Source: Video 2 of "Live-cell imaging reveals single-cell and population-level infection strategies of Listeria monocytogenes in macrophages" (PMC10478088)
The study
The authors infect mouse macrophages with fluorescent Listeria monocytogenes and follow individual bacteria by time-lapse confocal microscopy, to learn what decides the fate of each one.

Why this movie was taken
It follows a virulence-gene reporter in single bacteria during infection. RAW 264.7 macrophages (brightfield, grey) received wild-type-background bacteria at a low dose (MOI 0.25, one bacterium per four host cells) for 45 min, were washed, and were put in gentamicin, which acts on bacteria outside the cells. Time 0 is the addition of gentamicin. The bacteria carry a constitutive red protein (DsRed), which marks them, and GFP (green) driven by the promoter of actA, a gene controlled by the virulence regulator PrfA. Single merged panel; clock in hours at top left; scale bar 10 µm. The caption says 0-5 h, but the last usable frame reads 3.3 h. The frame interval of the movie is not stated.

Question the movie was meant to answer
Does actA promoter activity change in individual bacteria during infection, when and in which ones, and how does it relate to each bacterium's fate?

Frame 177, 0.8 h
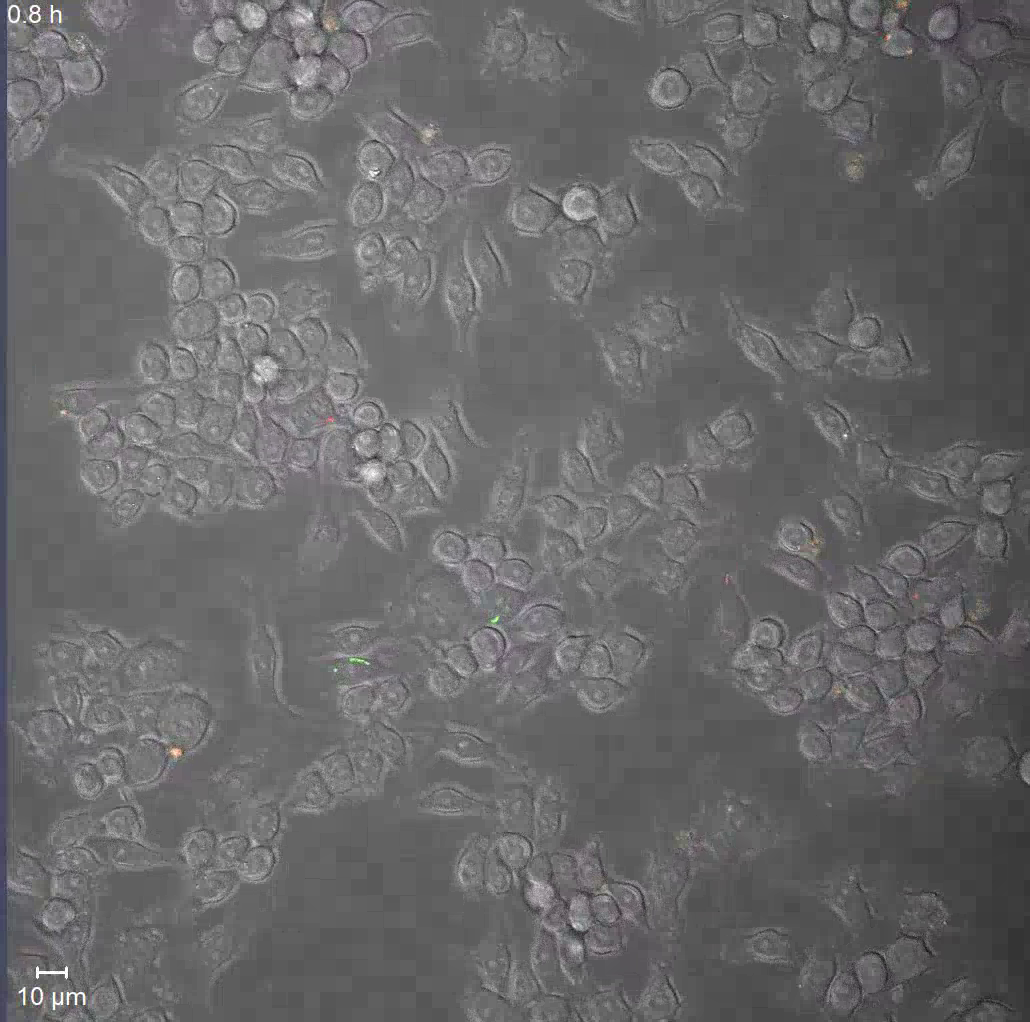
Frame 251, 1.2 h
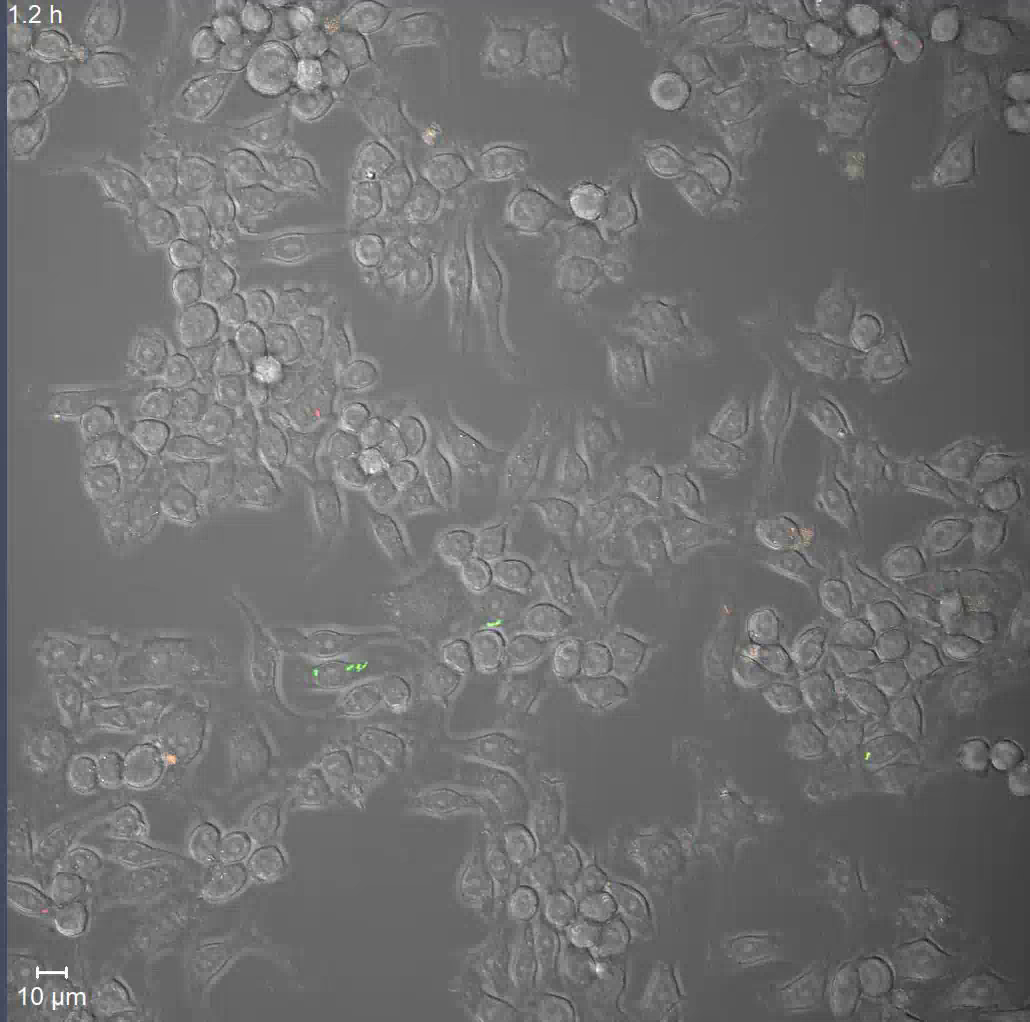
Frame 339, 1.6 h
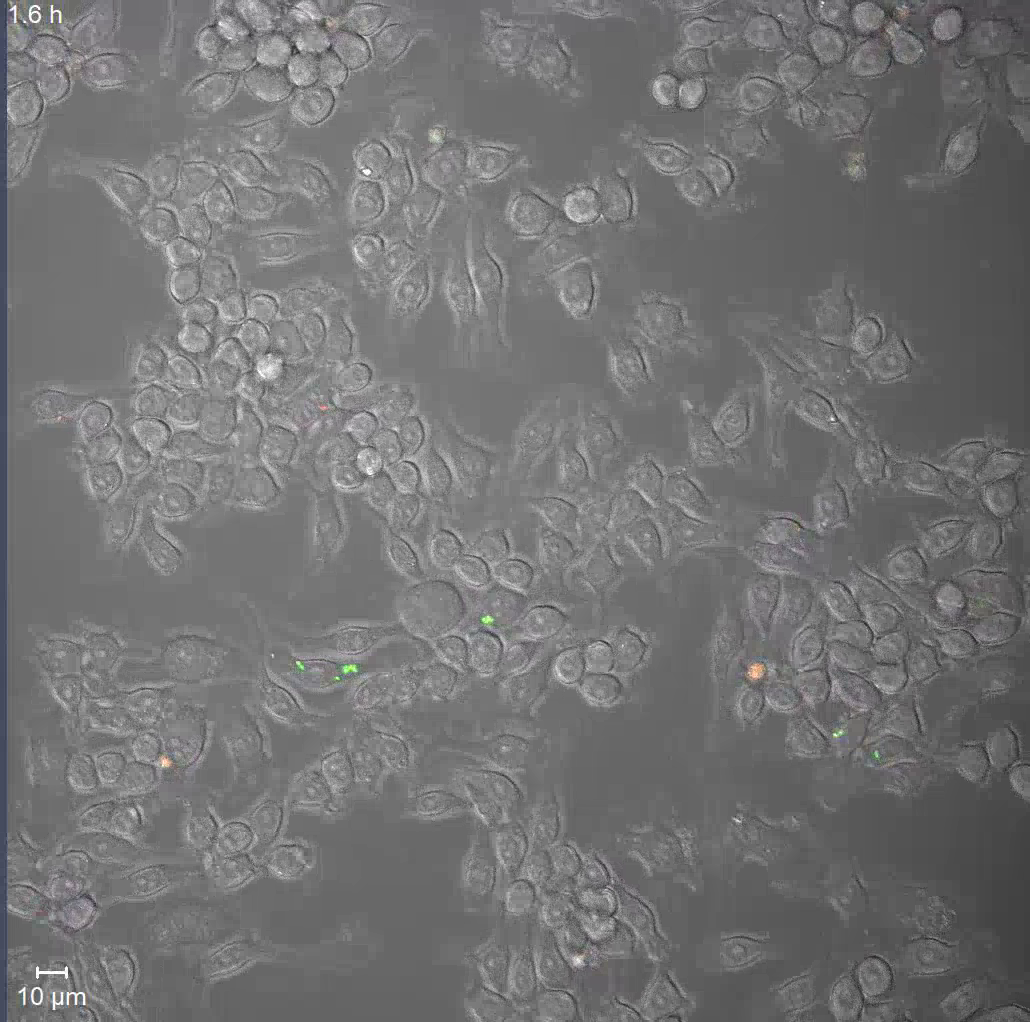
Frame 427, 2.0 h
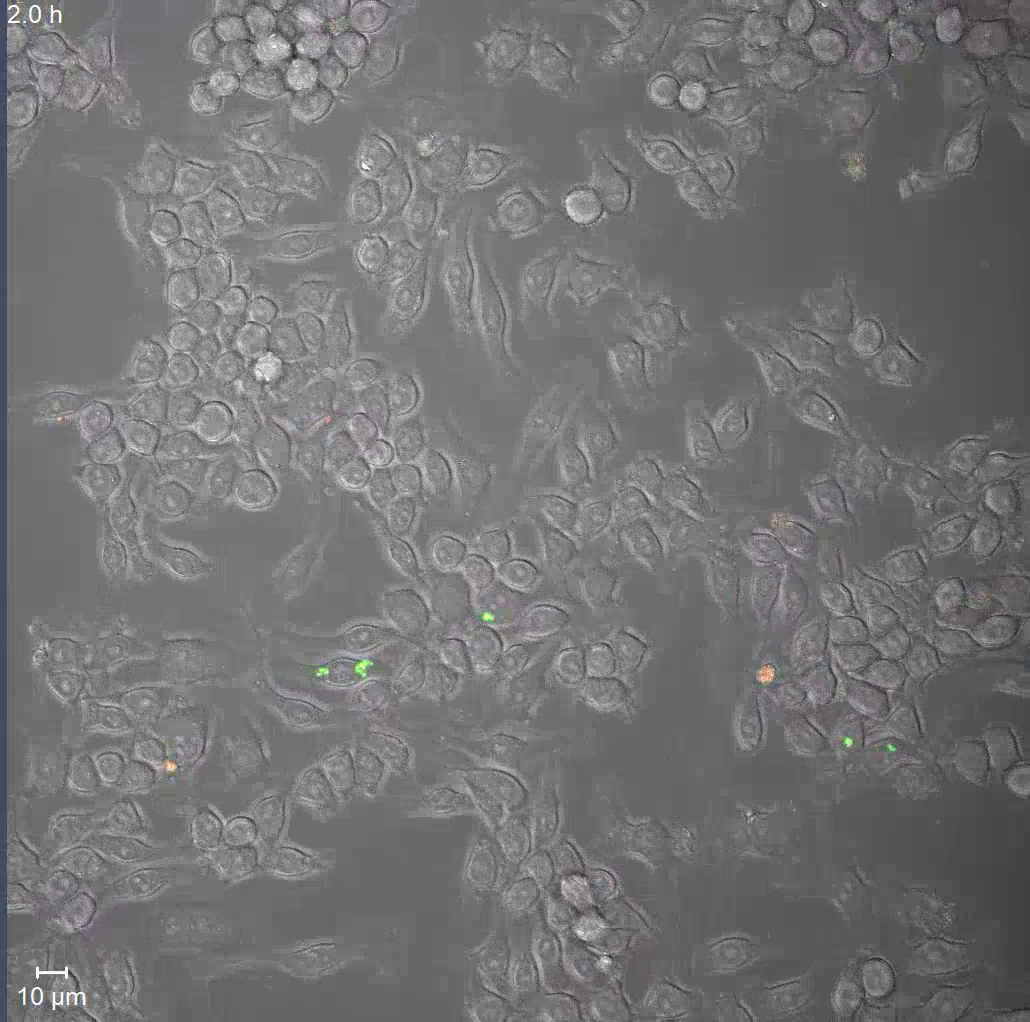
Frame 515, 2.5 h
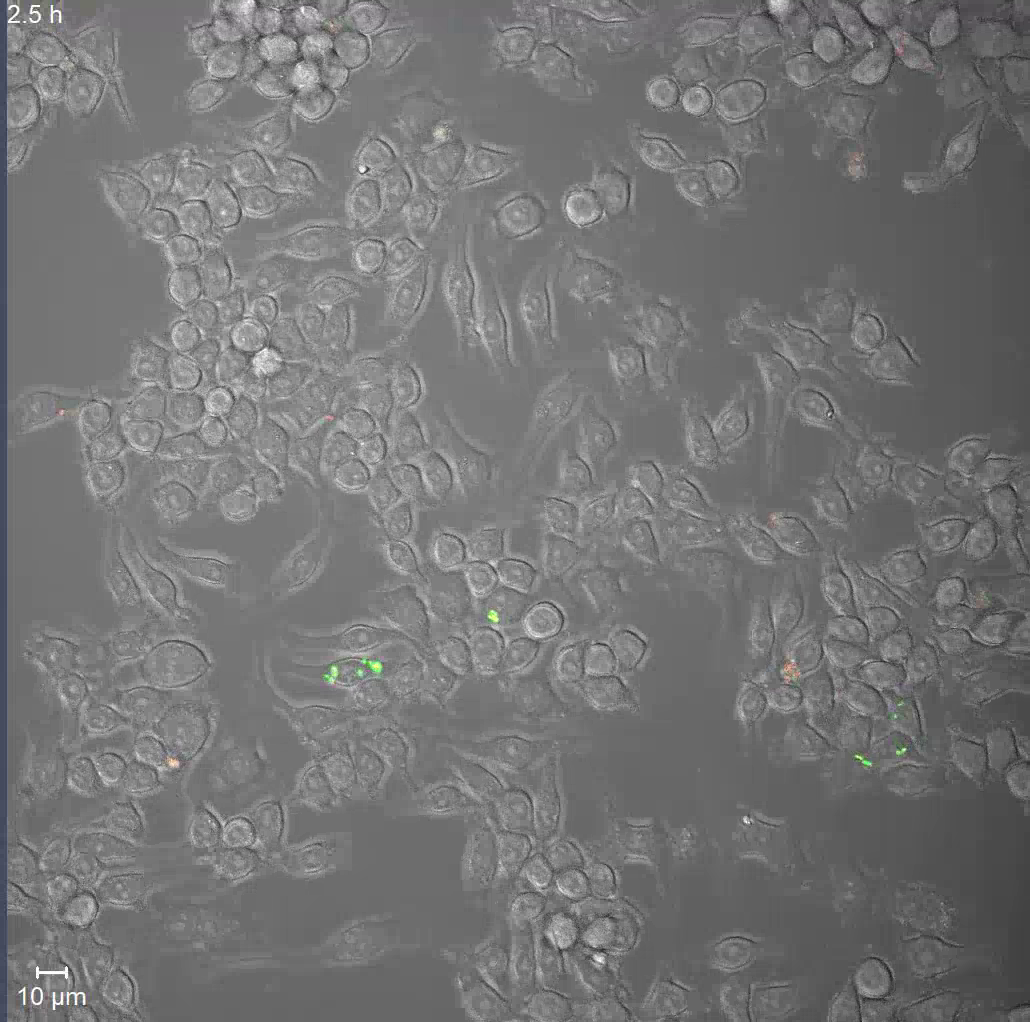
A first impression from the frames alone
Two sister bacteria leave one after the other along the same path and stop at the same place. The frames and earlier notes show that the two halves of a freshly divided actA-on rod travel the same route near 1.5 h, each at about 6 µm per minute, and settle together about 14 µm from the bacterium left behind. From other work, ActA-driven paths are usually curved and independent, so a shared route and shared endpoint are unexpected. Inference: the host may supply a track or gate, such as an existing protrusion, a membrane tunnel or a contact where the neighbour takes up material, and the first bacterium may open it for the second. Alternatives are that the two bacteria were still joined or lay in one narrow cytoplasmic channel, or that chance aligned them.

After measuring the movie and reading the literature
Two Listeria take the same route, minutes apart
In one event in one movie, two Listeria inside macrophages, possibly sisters, ran about 1.7 minutes apart along the same 10 µm line to the same resting place; two movies together do not show that such sharing is commoner than chance, and the cause is untested.

One event, in one host site of one movie, is confirmed as motion; its meaning is open. No actin, membrane or z data exist here, and the shuffled-pair test did not show that path sharing exceeds chance in the two movies together.

At about 1.4-1.5 h a bright body at the lower right lengthens and separates, and at frame 311 three spots are visible. The lead runs left through (863,747), (854,742) and (844,737). The follower waits near (875,744) while the gap grows from 4.2 to 10.4 µm, then passes (861,746), (852,742) and (844,737). Its path stays within 0.9 px, about 0.3 µm, of the lead's, about 1.7 min later. Both stop at the same place, 15-16 µm from a third bacterium that hardly moves. This argues against drift and a joined pair, and the three sharp simultaneous spots against a codec ghost.

Two parts of the first description are inference. Brightness before and after the split (2290, then 1537-1971) is compatible with a division but also with two overlapping rods. The dark line both cross looks like a cell edge, but brightfield cannot show that it separates two hosts.

How rare is it? In this movie 1 of 9 eligible run pairs shared a path; in Video 3, 2 of 59, and by eye those are crowded clumps. Shuffled pairs with aligned starts match in 5/312 and 79/3766 cases, so 3 of 68 stands against about 1.4 expected, no clear excess. In this movie alone the event beats its null (about 0.15 expected), but it was picked for looking striking. The closeness is notable, since only 1/312 shuffled pairs here comes within 1.5 px, and the common stop adds weight. Linking in crowds is rough.

Speeds of 5.6-9.5 µm/min fit other runs here (median 6.0) and, for most steps, lie at or above published averages of 4.4-5.6, so no special transport is needed. I favour ordinary actin-driven motion through one narrow exit (about 50%), with chance next (33%). A passage opened by the first bacterium is possible but unsupported. The pair's 49 min rest resembles published protrusion times in epithelium, but the bacterium left behind was also slow.

The source passages and figures I saw plot reporter level and replication, not paths. The nearest opened work tracks a pioneer and its daughters in epithelium. New is only this single resolved case. Membrane and actin labels over many divisions would decide it.

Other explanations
1) Chance alignment, about 33%: for, the pooled counts above and selection by eye; against, 0.3 µm agreement is matched by only 1/312 shuffled pairs in this movie, plus the shared stop. 2) Host track or membrane tunnel present beforehand, or a gate opened by the first bacterium, about 12% as a distinct cause: no tube visible, but it would not be expected to be. 3) Residual link between the two, about 4%: the gap grows to 10.4 µm while the follower stays still. 4) Compression or linking error, about 1%: three sharp spots at once.

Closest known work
Nearest opened: PMC6363384 (by keyword): a pioneer Listeria and its two daughters tracked for 180 min in epithelium. Same: lineage followed live during spread. Differs: epithelium, slow sampling, no daughter-after-daughter path in the passages seen. PMC12421892 (by keyword): protrusion-to-vacuole stages, protrusion about 45-66 min, epithelial cells with membrane labels; no passage found on two bacteria in one protrusion. PMC2699634 (by keyword): speed, and ActA bipolar before division and unipolar after. PMC6974566, PMC8593688 (abstracts only, not opened): lined invaginations that take up protrusions. Left as new: one resolved case of two bacteria using the same line about 1.7 min apart in macrophages.

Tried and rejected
Went against a special reading: shuffled-pair counts; no clean repeat in Video 3; the 49 min rest of the pair (f323-497, median step 0.6 px) does not show enclosure because the left-behind bacterium was also slow (1.0 px, no step >4 px); brightness before and after the split does not prove division. Method failures: green-excess maps smear; first tracking script gave no output, a lighter one worked; linking is unreliable in crowds. Searches on shared paths, leader-follower motion, two bacteria in one vacuole and nanotubes gave no direct match.

